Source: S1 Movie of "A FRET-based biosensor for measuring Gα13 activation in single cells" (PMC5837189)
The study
The authors build a FRET sensor for the G-protein subunit Gα13, made from one plasmid encoding Gα13 tagged with mTurquoise2 (donor), Gβ, and Gγ tagged with cp173Venus (acceptor), and test it in living human cells.

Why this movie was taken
Primary human umbilical vein endothelial cells (HUVECs) express the Gα13.2 version of the sensor together with a membrane-targeted, mCherry-tagged RGS domain of p115-RhoGEF, a domain that acts on Gα13 (label: +RGS). mCherry is not shown. Thrombin (1 U/ml), which acts on the cells' own protease-activated receptors, is added at about 110 s. A separate movie shows the control without the RGS domain. Single panel, widefield, one image every 10 s for 20 min; clock in min:s. Colour is the YFP/CFP ratio, with cool colours low and warm colours high; the sensor is designed so that Gα13 activation lowers the ratio. The image is smoothed, and areas outside a mask made from the CFP signal are black. No scale bar.

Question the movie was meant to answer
With the RGS domain present, what do the sensor ratio and the cells do over time before and after thrombin?

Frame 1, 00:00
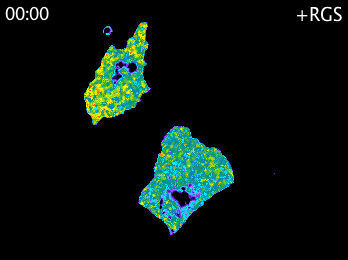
These two spread human endothelial cells carry the Gα13 switch that links thrombin to contraction. At rest, Gα13 binds GDP and sits with Gβγ at the plasma membrane, keeping mTurquoise2 close to cp173Venus, so FRET and the ratio are high. Thrombin cleaves protease-activated receptors, mainly PAR1 in endothelium, which drive GTP onto Gα13. The heterotrimer then separates or rearranges, and the ratio should fall. In endothelial cells generally, active Gα13 recruits RhoGEFs such as p115-RhoGEF, and RhoA and ROCK then raise myosin tension, opening gaps between cells.

The membrane-targeted RGS domain has no GEF activity. It can bind active Gα13, shielding the cell's own RhoGEFs, and can speed GTP hydrolysis. The experiment therefore asks whether receptor activation still registers on the sensor, and whether the cells still contract.

Before thrombin, both cells are broad and flattened with no sign of contraction, and their mostly intermediate-to-high ratios fit a largely intact heterotrimer. The upper cell has a higher ratio than the lower, probably reflecting different subunit balance as much as different activity, so each cell is its own baseline. The low ratio beside the lower cell's central masked area may be Gα13 without its Gγ partner on internal membranes, or a masking or intensity artefact, rather than local activation.

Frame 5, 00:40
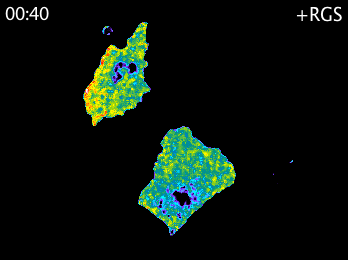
Both endothelial cells are still unstimulated and keep their broad, flat shape, so myosin tension is probably not rising. The lower cell's outline shifts slightly at its upper tip and outer margin, consistent with the small protrusions and ruffles that spread endothelial cells make at rest.

The sensor ratio drifts modestly upward over these 40 s, in the lower cell's body and margins and along one flank of the upper cell. This is opposite to what Gα13 activation should produce, so there is no sign of spontaneous receptor signalling. More Gα13 returning to the GDP-bound heterotrimer is possible, but with no known trigger, a focus, brightness or background shift is at least as likely, because both cells drift together and both outlines widen by 2 to 3% at the same time. Bleaching of mTurquoise2 is a weak explanation, since losing the donor also removes the cp173Venus light it excites.

The upper cell's high-ratio flank lies opposite a lower-ratio flank, which could be a slight offset between the two channels rather than polarised Gα13. The baseline is therefore not perfectly flat, and any thrombin response must be a fall larger than this drift.

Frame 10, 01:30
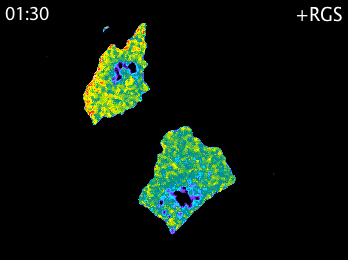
Both endothelial cells remain at rest, with thrombin still about 20 s away, and the Gα13 switch shows no activation: neither cell's ratio falls as a whole. The lower cell holds a nearly steady average beneath frame-to-frame mottling, while the upper cell drifts slightly higher, including toward its pointed tip. Because the cells now differ, a bleaching or illumination change common to both is a less complete explanation of the drift. Focus, background or slow subunit redistribution could contribute, and the movie cannot separate them.

The lower cell pulls in a small part of its outer margin from about 01:00, turning a rounded bulge into a straighter edge ending in a sharper corner. Over the same half minute the upper cell's narrow tip slims along its inner side, losing over a tenth of its area. These are probably local withdrawals between more firmly attached points, although thinning below the CFP mask threshold could look similar. The rest of both cells stays spread, so this is edge remodelling, not whole-cell contraction. It sets the background motility against which a thrombin response must be judged, and shows that the upper cell's tip was already withdrawing before thrombin.

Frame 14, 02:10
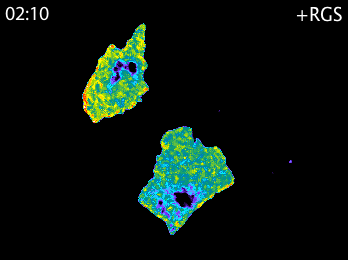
Thrombin has now reached its receptors, and Gα13 is probably starting to switch on: within about 20 s of addition at 01:50, the sensor ratio falls in both endothelial cells, cancelling the whole earlier upward drift. It is clearest by 02:00 to 02:10 in the upper cell's body and tip, and around the lower cell's central masked area. This fits PAR1 loading GTP onto Gα13, so that mTurquoise2 and cp173Venus move apart. The RGS domain does not abolish this step, as expected if it acts on Gα13 after GTP has bound. Whether it shrinks the response, by speeding GTP hydrolysis, cannot be judged from these cells alone.

Parts of both cells' margins stay high or rise, including the lower cell's outer edge. With a focus or channel shift during addition also possible, the pattern cannot yet be read as activation confined to the cell centre.

Both cells keep their spread area. The lower cell opens a small notch beside its upper lobe at 02:10, probably local edge withdrawal. Even without the RGS domain, contraction might not yet show this early.

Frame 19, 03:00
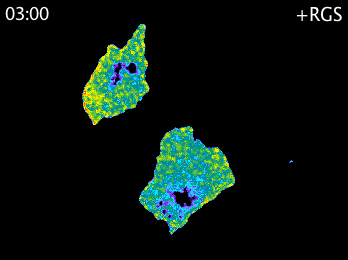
Gα13 probably reaches its full response in this interval and then stays active in both endothelial cells. The sensor ratio falls quickly, reaching its floor by about 02:30 to 02:40, some 40 to 50 s after thrombin, and then holds. The upper cell's total fall is about twice its earlier upward drift, although the flank that was highest at rest remains highest. The lower cell's fall is smaller, only a little larger than its drift, and it edges back up slightly by 03:00. The high ratio along its outer edge also weakens by 03:00, arguing against activation only at the cell centre.

A fast fall followed by a plateau suggests that receptors soon reload Gα13 with GTP about as fast as the RGS domain and intrinsic hydrolysis remove it, or that RGS binding holds some Gα13 away from Gβγ.

About 70 s after thrombin, both cells keep their full spread area. The lower cell's upper lobe only smooths along one side, and its notch persists. This is compatible with the RGS domain shielding RhoGEFs, but it may simply be early. Small masked spots near the lower cell's centre multiply, probably through local CFP dimming rather than gaps in the cell.

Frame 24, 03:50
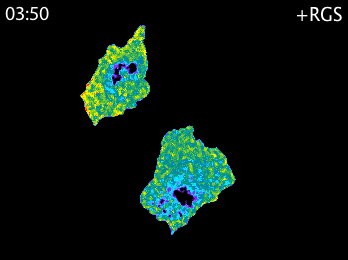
Gα13 signalling holds the plateau it reached by about 02:40 and does not strengthen further. Both endothelial cells dip slightly together near 03:20 to 03:30 and rise slightly together by 03:40, changes hardly beyond flicker. Some Gα13 could be rejoining Gβγ as GTP is hydrolysed, but movements shared by two separate cells are more likely a small focus or illumination change.

Two minutes after thrombin, neither cell has contracted as a whole. The upper cell's high-ratio flank sharpens into a small outward point by 03:40, and the lower cell's outer margin near its base becomes slightly scalloped. These are probably local protrusion and withdrawal between adhesions, similar in scale to the resting edge movements. Persistent sensor response with maintained spreading fits the RGS domain shielding RhoGEFs from active Gα13. At this stage it is weak evidence, because in the separate control movie the cells have lost only about 4% of their area by now.

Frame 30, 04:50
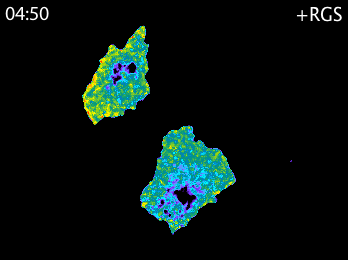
The sensor ratio dips twice in both endothelial cells at once, near 04:10 and again by 04:50, with a partial return at 04:30. Dips shared by two separate cells are more likely focus, illumination or background changes than two rounds of Gα13 activation. What stands out beyond them is local: in the lower cell, the low-ratio zone around the central masked area widens unevenly from about 04:00 and reaches well into the cell body by 04:50. More Gα13 may be GTP-bound and separated from Gβγ there as thrombin-cleaved receptors keep signalling. However, the lower cell's margins hold, and a small basal patch even rises. Background error beside the masked area could therefore contribute, as could Gα13 and Gγ redistributing differently onto internal membranes. The upper cell's outer flank stays high throughout.

The upper cell withdraws the small point on its flank between about 04:10 and 04:20, leaving a smoother edge, so that protrusion was transient. Three minutes after thrombin, both cells otherwise keep their spread area and main corners. Sustained sensor response without whole-cell contraction continues to fit RGS binding keeping active Gα13 from RhoGEFs.

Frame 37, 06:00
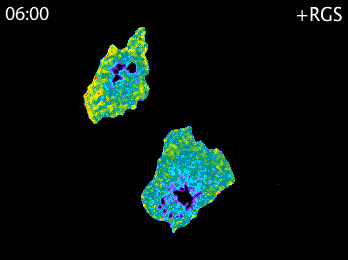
Gα13 activity is probably holding around a sustained level rather than building up. Both endothelial cells' sensor ratios recover together to about 05:30 to 05:40, then ease together by 06:00. In the upper cell the rise is clearest along its outer flank and lower body. In the lower cell, the lowest-ratio zone above the central masked area shrinks by about 05:20 to 05:40, but low values spread again by 06:00. GTP hydrolysis, perhaps sped by the RGS domain, could return some Gα13 to Gβγ while receptors reload it. Because two separate cells rise and fall in step, a shared focus or background change is the simpler explanation.

Four minutes after thrombin, both cells still hold their spread area. The lower cell rounds out the lobe opposite its outer corner and withdraws a small bump on its basal margin, suggesting that adhesions and protrusions still turn over locally. This remains compatible with the RGS domain limiting RhoA-driven contraction.

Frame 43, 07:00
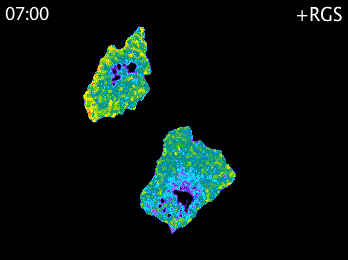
Gα13 signalling persists five minutes after thrombin, with the sensor ratio low and drifting slightly lower, so receptors probably still reload Gα13 with GTP against hydrolysis. The upper endothelial cell's high-ratio outer flank weakens modestly by 06:50 to 07:00. In the lower cell, most of the body stays near its earlier level, but the lowest-ratio zone spreads upward from the central masked area from about 06:40, and the lower-left lobe also falls by 07:00. This uneven decline could reflect more active Gα13, or Gα13 and Gγ separating onto different internal membranes. Beside the mask, where CFP is weak, background error could also produce it.

Neither cell contracts as a whole. The upper cell extends a small point on its inner margin from about 06:30, while the lower cell's outer margin bows slightly inward above a corner that holds or advances a little. Small protrusions and withdrawals therefore continue together, which fits tension staying limited while the RGS domain occupies active Gα13, though only the control can test that.

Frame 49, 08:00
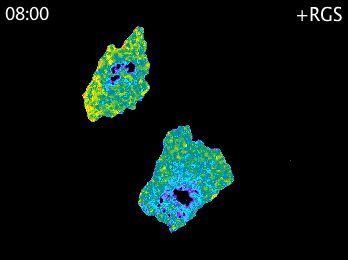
Gα13 signalling probably continues at a roughly steady level six minutes after thrombin, so the slight downward drift I described at 07:00 did not persist. Both endothelial cells' sensor ratios rise together from about 07:20 to 07:50 and ease together by 08:00. Within this, the upper cell's outer flank regains a higher ratio by about 07:30, and the lowest values above the lower cell's central masked area retreat before moderately low values spread through the body again. Some Gα13 may rejoin Gβγ as GTP is hydrolysed while receptors reload it. However, two separate cells keeping step over tens of seconds is better explained by a shared focus or illumination change than by matched cycles of Gα13 activity.

The upper cell withdraws most of the small point on its inner margin, and the lower cell's outer corner becomes blunter while its opposite lobe advances slightly, part of which is a small shift shared by both cells. Adhesions and protrusions are probably still turning over locally, without the collective inward pull expected of strong RhoA-driven contraction.

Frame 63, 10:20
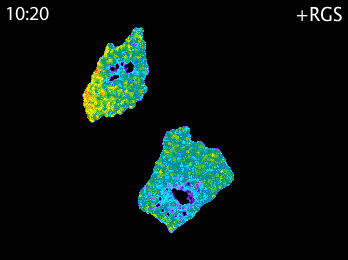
Gα13 signalling appears sustained rather than fading eight and a half minutes after thrombin, so receptors or RGS binding probably still keep part of the Gα13 pool away from Gβγ. The lower endothelial cell's body ratio stays low and nearly steady, and the lowest values around its central masked area only flicker and shift.

The upper cell becomes more uneven quite suddenly at 10:20: its outer flank is high over a broader area, while its tip and inner side are lower. Some heterotrimer may have re-formed locally. The neighbouring cell shows no matching side-to-side change, so a channel offset across the whole field is less likely, but a local focus or background disturbance is not excluded, and one frame is weak evidence for polarised signalling.

The upper cell draws in the small points along its inner margin, and the lower cell fills a shallow basal indentation, while both stay spread. By this time the cells in the separate control movie have lost about 12% of their area, so being "simply early" is now a weaker explanation. RGS shielding of RhoGEFs becomes more plausible, though weak contractility in these particular cells remains possible.

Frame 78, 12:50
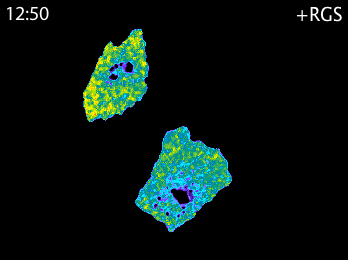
Gα13 signalling remains sustained in the lower endothelial cell 11 minutes after thrombin: low sensor ratios spread further through its body between about 11:40 and 12:20, then partly recover by 12:50. This looks like fluctuation around a steady level, with receptors still reloading Gα13 or RGS binding still holding it from Gβγ.

The upper cell's side-to-side difference peaks at 10:30 to 10:40 and is gone by 11:00, so it lasted well under a minute. It leaves a more even ratio by 12:50, still well below the level just before thrombin. So brief a change, with high and low sides appearing and vanishing together, further weakens the case for polarised activation. The lower cell shows no matching change, so a passing local focus or background disturbance is a better guess than a shift of the whole field, and heterotrimers re-forming is not needed to explain it.

The lower cell slowly extends the lobe opposite its outer corner, turning a rounded edge into a pointed one, while the outer corner draws in slightly. The upper cell's tip continues to shorten slowly. Protrusion and withdrawal roughly balance and both cells stay spread, so contractile tension probably remains limited, as RGS shielding would predict.

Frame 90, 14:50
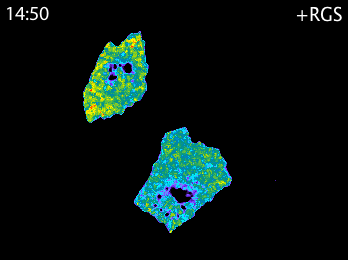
Gα13 signalling holds at a sustained level 13 minutes after thrombin, without clear recovery in the lower endothelial cell. Its sensor ratio stays low, and its upper lobe and body lose some of their higher patches by 14:50, a decline barely beyond flicker. Receptors may still be reloading Gα13 as GTP is hydrolysed, or RGS binding may be keeping part of it from Gβγ. The upper cell remains at a higher ratio, but its side-to-side difference partly returns by 14:10 to 14:30, so the evening-out I described at 12:50 was temporary and gives little support for heterotrimers re-forming.

The upper cell's blunt tip narrows to a point by about 13:50, and the lower cell's outer margin flattens slightly, probably through local edge withdrawal. Both cells otherwise keep their spread area, as expected if the RGS domain shields RhoGEFs from active Gα13. The lower cell's central masked area widens on one side, probably because CFP dims below threshold there, rather than because a gap opens.

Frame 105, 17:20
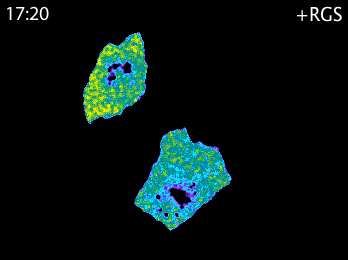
Gα13 signalling still shows no lasting recovery about 15 and a half minutes after thrombin. The lower endothelial cell's sensor ratio rises briefly at 15:20, most clearly through its upper body, falls again by 15:40 to 16:00, and remains low at 17:20 after another small, short rise. The upper cell rises and falls at almost the same time, peaking at 15:30 and lowest near 16:00, with a higher ratio along its outer flank throughout. Reversals this fast and shared by two separate cells look more like a focus or illumination change than the whole Gα13 pool switching off and on. The sustained low level fits receptors still reloading GTP, or RGS binding holding Gα13 from Gβγ, although slow bleaching or subunit redistribution could add to it by now.

Both cells keep their main corners and spread area; the lower cell only blunts its basal tip slightly, and the upper cell smooths its inner margin as its tip shortens a little further. Such small withdrawals need only local adhesion turnover. Continued spreading remains consistent with the RGS domain uncoupling active Gα13 from RhoA-driven contraction.

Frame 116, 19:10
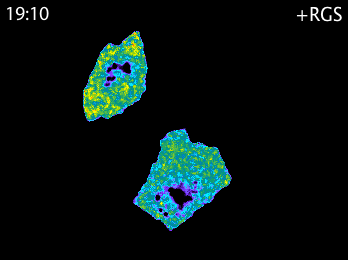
Gα13 signalling persists more than 17 minutes after thrombin, with no clear return toward the resting state. In the lower endothelial cell the sensor ratio stays low. Its lowest values around the central masked area widen modestly from about 18:00 and remain at 19:10, while the rest of the body only flickers. Receptors may still be reloading GTP, or RGS binding may hold Gα13 from Gβγ. Because the decline sits beside the masked area, background error or Gα13 and Gγ on different internal membranes are at least as likely as new activation.

The upper cell's ratio dips as a whole between about 18:30 and 19:00, including its body and the zone around its own masked area, then starts back up by 19:10, with its upper tip staying relatively high. A dip this short is more like the earlier swings than a fresh round of Gα13 activation.

The upper cell blunts its lower point by 19:10, and the lower cell's upper lobe gains a sharper shoulder. These are local edge adjustments; neither cell contracts as a whole. Sustained sensor response without contraction is what RGS uncoupling predicts, though two cells cannot show that the RGS domain is responsible.

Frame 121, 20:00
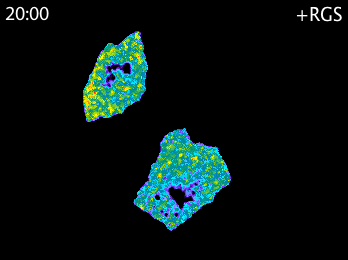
Gα13 signalling has not visibly switched off by the end of the movie, 18 minutes after thrombin. The lower endothelial cell keeps a low sensor ratio, and the lowest values beside its central masked area show no clear further spread. Receptors may still be reloading GTP, or RGS binding may hold Gα13 from Gβγ; the ratio alone cannot separate these from slow bleaching or subunit redistribution. The upper cell recovers from its dip by 19:30 and then eases slightly, ending where it has been since about 02:40 and well below its level just before thrombin. Coarser mottling in both cells at 20:00 is probably noise.

Both cells finish spread, with their main corners in place; the lower cell only rounds off the shoulder on its upper lobe. The sensor therefore reports an early, lasting response without whole-cell contraction: each cell's area is within about 2% of its value before thrombin, whereas the cells in the separate control movie lose about 22%. RGS shielding of RhoGEFs would explain this, but so few cells cannot prove it.

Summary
Thrombin-cleaved receptors, mainly PAR1 in endothelium, load GTP onto Gα13, which separates or rearranges from Gβγ and lowers sensor FRET. In other endothelial work, active Gα13 then drives RhoA, ROCK and myosin contraction through RhoGEFs. The membrane RGS domain can bind active Gα13, shielding those RhoGEFs, and may speed GTP hydrolysis.

Before thrombin, both endothelial cells were spread, and their ratios drifted modestly upward. Within about 20 s of addition at 01:50 the ratio fell in both, reaching a floor by 02:30 to 02:40. Gα13 therefore probably switched on despite the RGS domain. Both cells then stayed below their level just before thrombin until 20:00. Most later swings occurred in both cells at once, so they are probably focus or illumination changes rather than cycles of Gα13 activity. Neither cell contracted as a whole. Small margins protruded and withdrew throughout, and the upper cell shortened its tip. Limited tension is thus plausible, although neither RhoA nor myosin was measured.

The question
With the RGS domain present, the sensor ratio drifts slightly upward before thrombin, falls soon after it (02:00 to 02:40), and shows no clear recovery by 20:00. The fall is larger in the upper cell, about twice its earlier drift; in the lower cell it is only a little larger than the drift. Both cells remain spread, as 00:00, 03:00, 07:00, 12:50 and 20:00 show: their areas end within about 2% of their values just before thrombin.

In the separate control movie, the ratio falls further, by roughly twice the upper cell's fall if the display scaling is the same, reaches its minimum near 02:20 and partly recovers by 06:00. The control cells shrink steadily, by about 12% at 10:20 and 22% near the end. This fits the RGS domain both limiting the sensor response and preventing contraction. It remains a comparison of one field each, and bleaching, focus or subunit redistribution could add to the late, low ratios. Quantified ratios and areas from many cells are needed.

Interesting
1. The lower cell's low-ratio zone beside its central masked area falls more than the rest of the cell (04:50, 07:00, 19:10). Gα13 may sit on internal membranes without its Gγ partner, or be active there. Confidence is low because the zone borders the mask, where the ratio is least reliable. Raw-channel confocal imaging with membrane markers, plus a GTP-loading-deficient Gα13 sensor, would test this.

2. Neither cell's ratio recovers in 18 minutes, whereas the control's deeper fall partly reverses. Receptors may keep reloading GTP, or RGS binding may hold Gα13 from Gβγ. In other cells, full-length p115-RhoGEF binds Gα13 more briefly than LARG does (PMC9700851), so long holding by its RGS domain cannot be assumed. Confidence is moderate that the ratio stays low, low about why. A PAR1 antagonist added after the response, an RGS mutant unable to bind Gα13, and vehicle-treated cells to measure drift would separate these.

3. The upper cell's narrow tip shortens and broadens in uneven steps, first at 01:00 to 01:30, then up to about 06:00, and again from about 13:00 to 16:00. Confidence is high in the shape change, low that thrombin causes it, since the first step comes before thrombin. It could be ordinary tail withdrawal or residual contractility. Longer baselines, adhesion markers and ROCK inhibition would help.

